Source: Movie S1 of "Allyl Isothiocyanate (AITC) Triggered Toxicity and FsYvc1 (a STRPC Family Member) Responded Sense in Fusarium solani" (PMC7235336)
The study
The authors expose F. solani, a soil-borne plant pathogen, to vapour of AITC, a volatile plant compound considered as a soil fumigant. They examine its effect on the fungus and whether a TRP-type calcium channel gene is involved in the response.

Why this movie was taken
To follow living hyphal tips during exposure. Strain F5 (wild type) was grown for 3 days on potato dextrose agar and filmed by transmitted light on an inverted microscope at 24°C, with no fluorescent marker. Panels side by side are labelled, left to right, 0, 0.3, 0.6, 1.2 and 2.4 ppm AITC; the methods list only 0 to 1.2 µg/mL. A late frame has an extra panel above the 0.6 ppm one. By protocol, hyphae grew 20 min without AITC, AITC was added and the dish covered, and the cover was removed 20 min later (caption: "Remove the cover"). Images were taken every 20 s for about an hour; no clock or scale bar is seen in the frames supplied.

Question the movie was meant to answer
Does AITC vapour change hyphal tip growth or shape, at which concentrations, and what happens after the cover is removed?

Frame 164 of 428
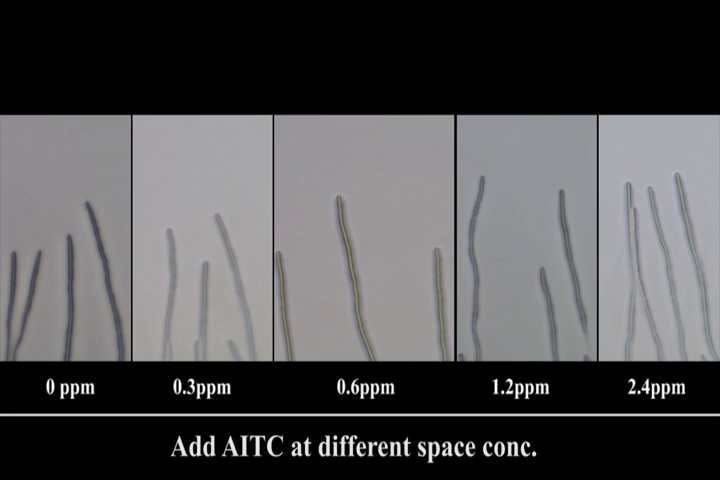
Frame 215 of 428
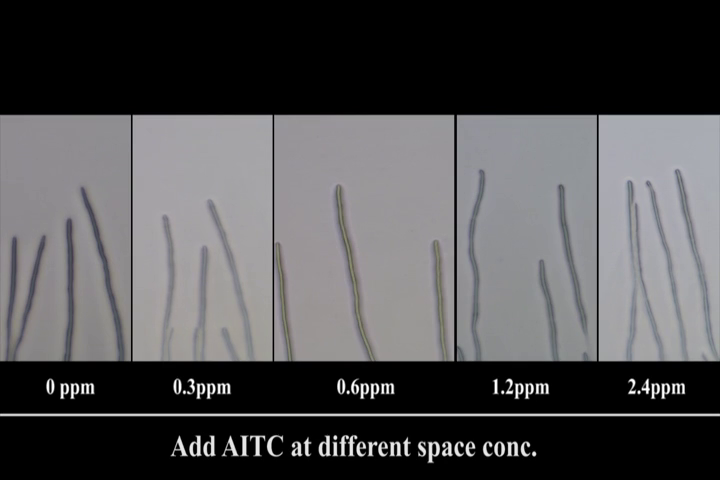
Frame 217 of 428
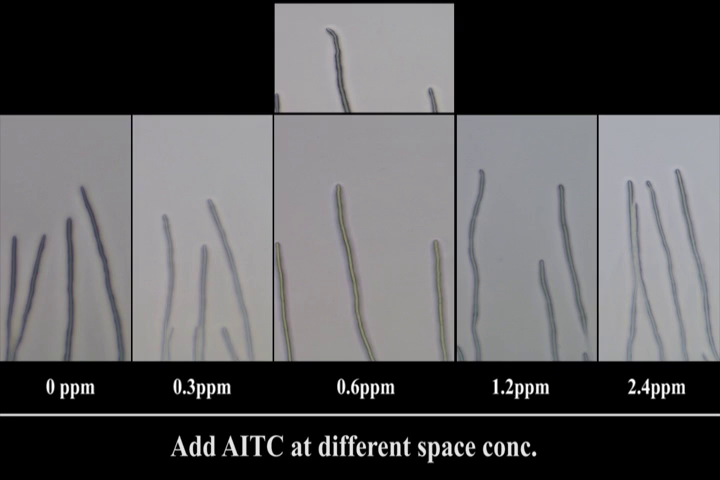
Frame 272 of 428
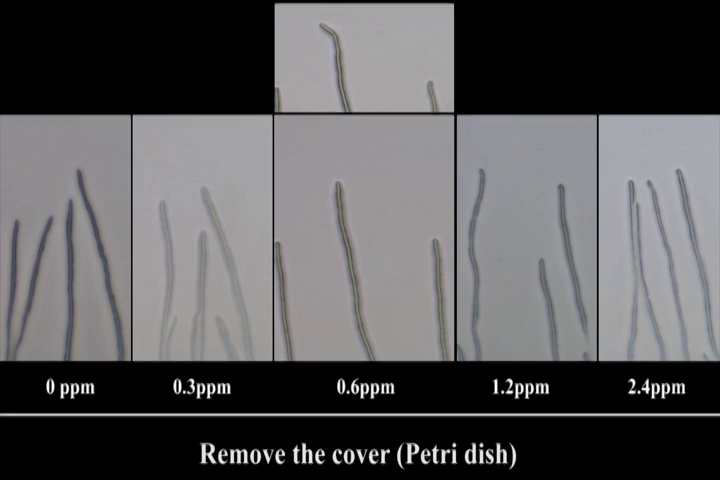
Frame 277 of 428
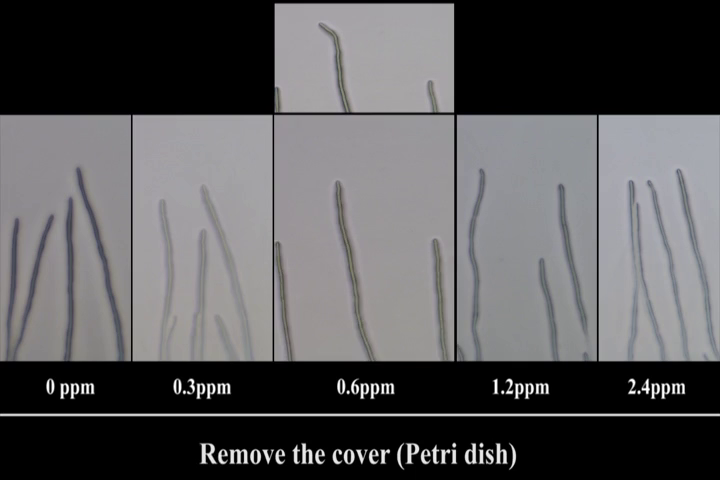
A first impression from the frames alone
Arrest times look roughly like a concentration-times-time threshold, so 0.3 ppm may have been uncovered before it could stop. Taking the jolt near frame 145 as dosing, near-arrest takes about 30 frames at 2.4 ppm, 45 at 1.2 ppm and 85 at 0.6 ppm. Dose times delay is therefore about 72, 54 and 51 ppm-frames, similar across a fourfold dose range. A cell consuming a finite thiol pool before essential proteins are hit could behave this way. By the same rule, 0.3 ppm would arrest only after about 170 frames or more, later than the probable lid removal near frames 281-287. Its survival would then reflect exposure length as well as dose. Against this, 0.3 ppm slows early and then changes little. Arrest times are visual estimates and the dosing time is inferred.

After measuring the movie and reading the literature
Higher mustard-oil dose stops fungal tips slightly sooner
In one film, fungal tips stop sooner in stronger mustard-oil vapour, but four times the vapour only about halves the delay and the weakest dose slows tips early, so a simple "dose times time" limit does not fit.

Limits first: one film, one field and three tracked tips per dose, no exposure longer than 20 min, and no thiol readout. Whether 0.3 ppm tips would eventually stop, and why tips stop, cannot be tested here. One test also went against my reading: with 0.3 ppm left out, strict dose x time predicted its late speed best (0.46 against 0.54 observed).

The reader's clock is sound. Images change every 2.4 frames, so at 20 s each the optical jolts near 145 and 279-287 sit at 20 and 39-40 min, the protocol's dosing and uncovering.

The order is also real. Mean time to half speed is 23, 38 and 46 frames at 2.4, 1.2 and 0.6 ppm; to one tenth, 52, 61 and 81, with individual tips overlapping.

The constant product is not. Between 0.6 and 2.4 ppm the half-speed time differs 1.35- to 2.90-fold in 9 of 9 tip pairs, where the rule needs fourfold. Time scales as dose to the power -0.49 +/- 0.25; all criteria and smoothings exclude -1. At the same product, 40 ppm-frames, 3 of 3 tips at 0.6 ppm run at 0.16-0.31 of normal and 6 of 6 at higher doses at 0.53-0.73.

Nor is 0.3 ppm silent until a pool runs out. Within 20-55 frames of dosing 3 of 3 tips run at 0.66-0.82, outside their own earlier range (0.90-1.11), while 4 of 4 controls hold 0.92-1.01; contrast is steady then. This is the same period in which 0.6 and 1.2 ppm tips begin to slow. None of the three stops.

I read this as graded inhibition: similar onset, depth set by dose (60%). A shared delay in vapour delivery could cause the onset; that is inference. Cumulative damage with a lag or weaker dose power remains a serious rival (25%); the strict threshold is unlikely (7%).

A weaker form of the reader's idea survives. At 0.3 ppm 3 of 3 tips are slower late under cover (0.57-0.59), and two tips still trackable after uncovering stay at 0.47-0.56. But single-tip trends are weak (p = 0.05-0.29) and contrast falls in that window.

The source's Fig. 1E (n = 3) already plots dose-ordered slowing, with half-rate times about 1.4-fold apart for a twofold dose, by eye. Fig. 5, Fig. 6 and the supplement add no arrest timing. Glutathione depletion by this vapour is known in Arabidopsis, where depletion did not always stop growth. What is new is a small scaling measurement, mostly negative.

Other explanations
1. Strict dose x time threshold from a finite thiol pool (the reader's). For: dose order; out-of-sample late 0.3 ppm rate 0.46 against 0.54 observed; 0.3 ppm falls further late. Against: half-speed ratio 1.35-2.90 in 9 of 9 pairs instead of 4; no overlap at 40 ppm-frames (3 of 3 against 6 of 6); early slowing in 3 of 3 tips at 0.3 ppm. Thiols not measured. Likelihood 7%.
2. Cumulative damage with a delivery lag or a lower dose power. For: in-sample fit better than the strict rule (AIC -497, -499); 10% times roughly fit a lag of about 43 frames plus 23/dose (my arithmetic). Against: trained without 0.3 ppm they predict late rates of 0.26 and 0.12 against 0.54 observed. Likelihood 25%, because a real dish may have uneven delivery.
3. Dish-to-dish difference in dosing or true vapour level. One field per dose, so not testable; would undo any scaling law. Included as a caveat on 1, 2 and the best reading. Likelihood that it alone makes the pattern 5%.
4. Drift, focus or general slowing. Control is flat under cover in 4 of 4 tips. Shaft contrast at 0.3 ppm is steady while the early slowing occurs (35-41 at frames 155-230) but drops to about 28-31 from frame 250, so the late part of the 0.3 ppm decline could be biased. Likelihood 3% for the early slowing.

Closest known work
Nearest: PMC7235336 (source; passages and figures opened): same experiment and dose-ordered slowing. Left as new: only the arrest-time scaling, its failure as dose x time, and 2.4 ppm timing.
PMC4406002 (opened): same vapour depletes glutathione in Arabidopsis, dose- and time-dependent and reversible; tolerance follows glutathione. Differs: plant, hours. Near-complete depletion at 0.1 M for 1 h gave no growth inhibition, while a low-glutathione mutant was inhibited: evidence both for a thiol role and against depletion alone meaning arrest.
PMC4691101 (opened): the vapour slows intracellular movement by 10 min and stops it by 30 min, dose- and time-dependent, reversible. Differs: plant cells, no growth.
PMC4452805 (opened): Alternaria; allyl isothiocyanate lengthens lag more than it lowers growth rate. Differs: liquid culture.
PMC9697429 (opened): Aspergillus flavus, 0, 3 and 24 h exposures by dose; coarse.
PMC10743604 (opened): allicin vapour on Mucorales, deposition estimates, thiol-related; other compound.

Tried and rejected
Caption time as dosing time: rejected by image cadence; it weakens scaling to -0.2 to -0.3. Smoothing 4, 6, 10 frames and three thresholds: same conclusion, all intervals exclude -1. Six rate models with 0.3 ppm left out: inconclusive, and out-of-sample in favour of dose x time, against my reading. Focus as cause of early 0.3 ppm slowing: rejected by steady contrast. Searches for isothiocyanate or fumigant dose-time laws in fungi and tip arrest under vapour: no direct match. Backward shifts of arrested 1.2 ppm tips after uncovering were not used.

